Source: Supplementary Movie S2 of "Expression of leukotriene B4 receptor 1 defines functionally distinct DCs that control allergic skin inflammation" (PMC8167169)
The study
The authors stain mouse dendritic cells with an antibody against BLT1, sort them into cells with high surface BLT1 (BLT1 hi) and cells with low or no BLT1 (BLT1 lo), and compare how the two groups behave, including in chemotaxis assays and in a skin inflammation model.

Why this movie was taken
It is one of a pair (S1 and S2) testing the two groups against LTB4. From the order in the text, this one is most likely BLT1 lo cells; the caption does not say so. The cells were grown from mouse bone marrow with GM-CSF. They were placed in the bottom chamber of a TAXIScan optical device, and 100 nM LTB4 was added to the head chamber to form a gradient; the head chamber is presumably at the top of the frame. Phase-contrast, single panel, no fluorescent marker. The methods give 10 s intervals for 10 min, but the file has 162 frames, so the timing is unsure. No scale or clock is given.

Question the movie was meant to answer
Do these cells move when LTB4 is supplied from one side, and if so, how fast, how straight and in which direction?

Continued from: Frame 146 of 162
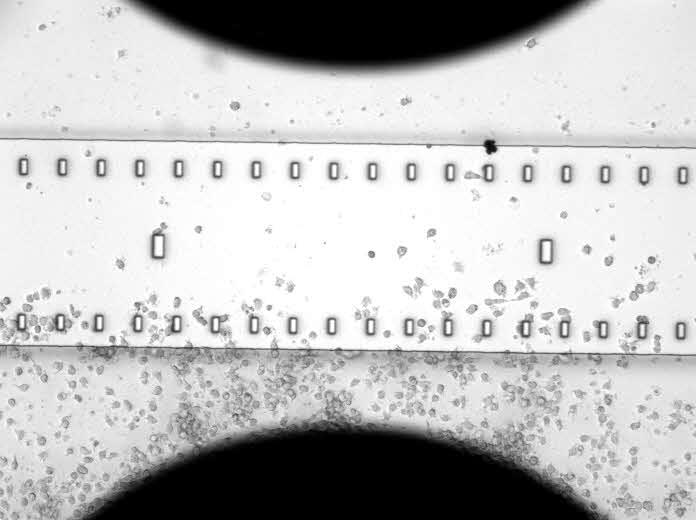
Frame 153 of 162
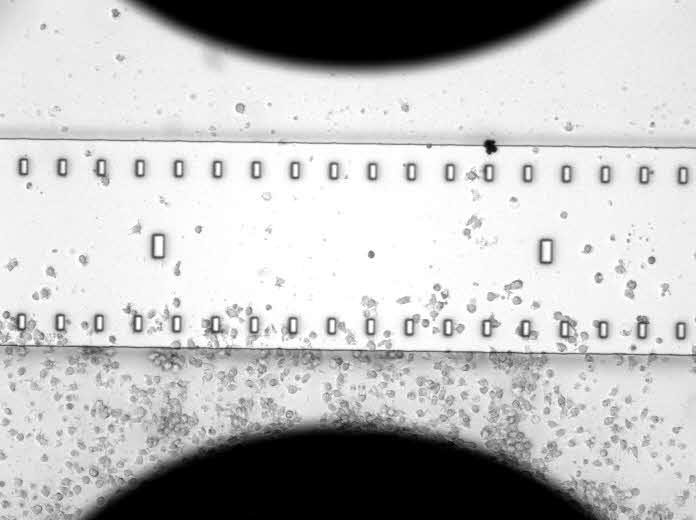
The cells keep crawling with strong polarity but split headings. The former leader resting against the mid-terrace pillar stretches, slips around it and descends. On the same flank the fresh climber goes all the way from the first pillars to the source-side pillars within about ten frames of setting out, one of the straightest and fastest runs so far, and a late burst brings several more cells up from the first-row cluster. Near the centre, a cell drops from mid-terrace almost to the first pillars and stretches across the gradient, and the long spindle shortens early, probably by rear contraction. A rounded body between them never moves, presumably stuck fast.

Close to the presumed LTB4 source, one cell vanishes into the far opening. The cell that had just crossed into the source hesitates: it slips back to the edge, moves along it and then turns inward again, so the crossing holds but its heading is unsteady. Scarce BLT1 would explain such hesitation beside rare strong runs, as would a fading gradient.

In the loading chamber, the central aggregate disperses, while one side's aggregate lengthens into a column toward the terrace; local attractants or convection remain possible.

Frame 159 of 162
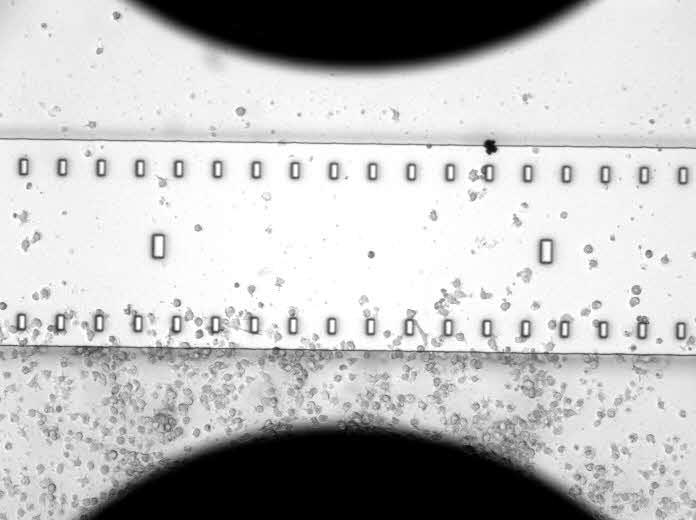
The cells stay motile and polarised without sharing a heading, so the presumed LTB4 gradient still fails to organise them. The fast climber on one flank is the exception: it passes the source-side pillars, crosses the edge and enters the source, and a second cell on that flank climbs to the same pillars behind it. In the source, the cell that had hesitated at the edge now moves sideways and gradually deeper.

Below the source-side pillars, a loose pair breaks up: one member slides sideways across the gradient and gains only a little height late, while the other climbs toward a cell holding at those pillars. On the first flank a few more cells pass mid-terrace. On the other, rounded cells barely shift.

Just ahead of the first pillars, near the centre, scattered cells converge into a cluster instead of advancing, and a cell behind them stretches into a long oblique spindle past a pillar, probably because its rear stays attached as its front protrudes. Short-range attractants or chance contact could gather the cluster. Scarce BLT1 fits this weak steering, but a flow or fading gradient could contribute.

In the loading chamber, one side's aggregate builds and then contracts, while the opposite column loosens and regroups deeper, so gathering remains local and reversible.

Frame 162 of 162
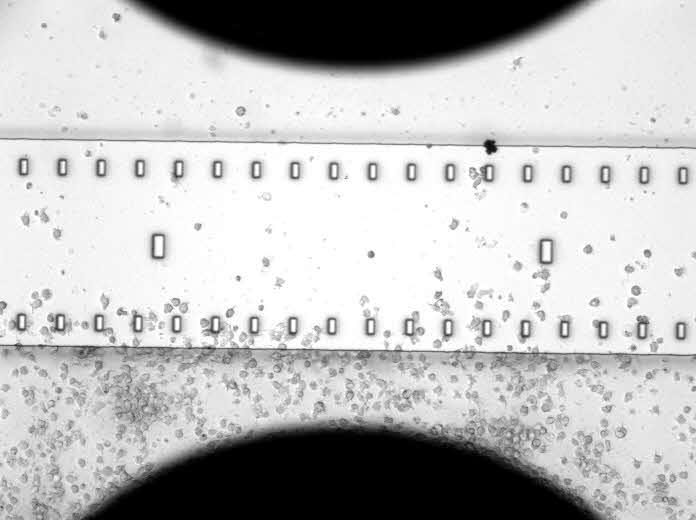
The cells end as they have behaved throughout: individually motile, weakly guided. In the presumed LTB4 source, one cell crawls steadily toward the far opening, the latest entrant edges further in, and a rounded neighbour stays put. On the terrace a cell climbs obliquely from just beyond the first pillars. Others cross the gradient: one moves sideways and slightly back below the source-side pillars, another slides up against a mid-terrace pillar. The recent central cluster strings out, with one tapered member ahead, so its adhesion was brief; the oblique spindle is lost early, probably by rear contraction.

In the loading chamber, one side's small aggregate gains neighbours and spreads into a large, loose mass closer to the terrace, perhaps through local attractants or convection.

These cells therefore move, but with frequent turns and no common heading. Of about 65 cells on the terrace, half are still among the first pillars and only about ten lie in the half nearer the source, as scarce BLT1 would predict. Rare source entries could reflect residual receptor or persistent random crawling, and loose debris still drifts toward the source, so a slow flow may disturb the gradient. Without a verified gradient, receptor dependence is not settled, and without reliable timing neither is speed.

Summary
These GM-CSF-grown dendritic cells crawl by actin-driven protrusion and rear contraction. In leukocytes, BLT1 signalling through Gi can bias protrusion toward LTB4. Times are frame numbers, because the interval is uncertain; distances assume the standard 260 µm TAXIScan channel [PMC5374612].

At frame 1 most cells lie in the loading chamber, with several dozen already among the first pillars. A ragged group moves onto the terrace, and the terrace holds about 70 cells over frames 15 to 34. Instead of growing, that number falls to about 45 by frames 45 to 74, then recovers to about 65. From frames 24 to 60 a few cells climb the terrace and one enters the presumed source chamber, while others turn, stall or fall back. Between about frames 58 and 102 at least four cells leave the source side for the terrace; one of them later goes back in (111). Bursts of climbing recur, each partly lost, and two more cells enter the source near the end (146, 158). Throughout, loading-chamber cells gather into aggregates that shift, disperse and re-form. Small, loose bodies drift straight toward the source at about 8–12 µm per frame from frame 5 onward, which indicates a slow flow. The cells are motile and polarised but at most weakly guided, as scarce BLT1 would predict.

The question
Mostly answered. The cells do move, and not only by flow: many stretch, turn and descend against the drift. Staying still is no evidence against flow, because attached cells resist it. Paths are mostly not straight. Direction is mixed: among cells that clearly moved after frame 35, 25 of 43 tracks ended nearer the source. In the companion movie S1, probably BLT1 hi cells, the figure is 41 of 60, but the larger difference is recruitment: its terrace fills from about 60 to about 300 cells, with no comparable drift seen. Moving cells here cover roughly 10 µm per frame. At 10 s per frame that would be about 60 µm per minute, implausibly fast for dendritic cells, so the true interval is probably longer and I give no speed per minute. Receptor dependence still needs a no-LTB4 control and a verified gradient, especially since flow toward the source could push LTB4 back.

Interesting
First, loose bodies drift toward the source here but not detectably in S1. A flow could carry loose cells forward and make the gradient shallower over the terrace. I am confident of the drift, less so of its cause or effect. Inert beads and a fluorescent tracer would test both.

Second, some cells leave the source side against that drift (frames 58–102), and one shuttles out and back (91–111). Receptor desensitization, a fading gradient or random crawling could explain this. I am confident of the returns, though identities were followed by eye, but not of the cause. Tracking with internalization-deficient BLT1 would help.

Third, loading-chamber cells repeatedly form and lose aggregates (frames 16, 32, 102, 162). They may release short-range attractants, as swarming neutrophils do with LTB4 [PMC10393954]. The gathering is clear, but its cause is uncertain, since convection is possible. Blocking LTB4 synthesis, chemokine receptors or integrins would test signalling and adhesion.

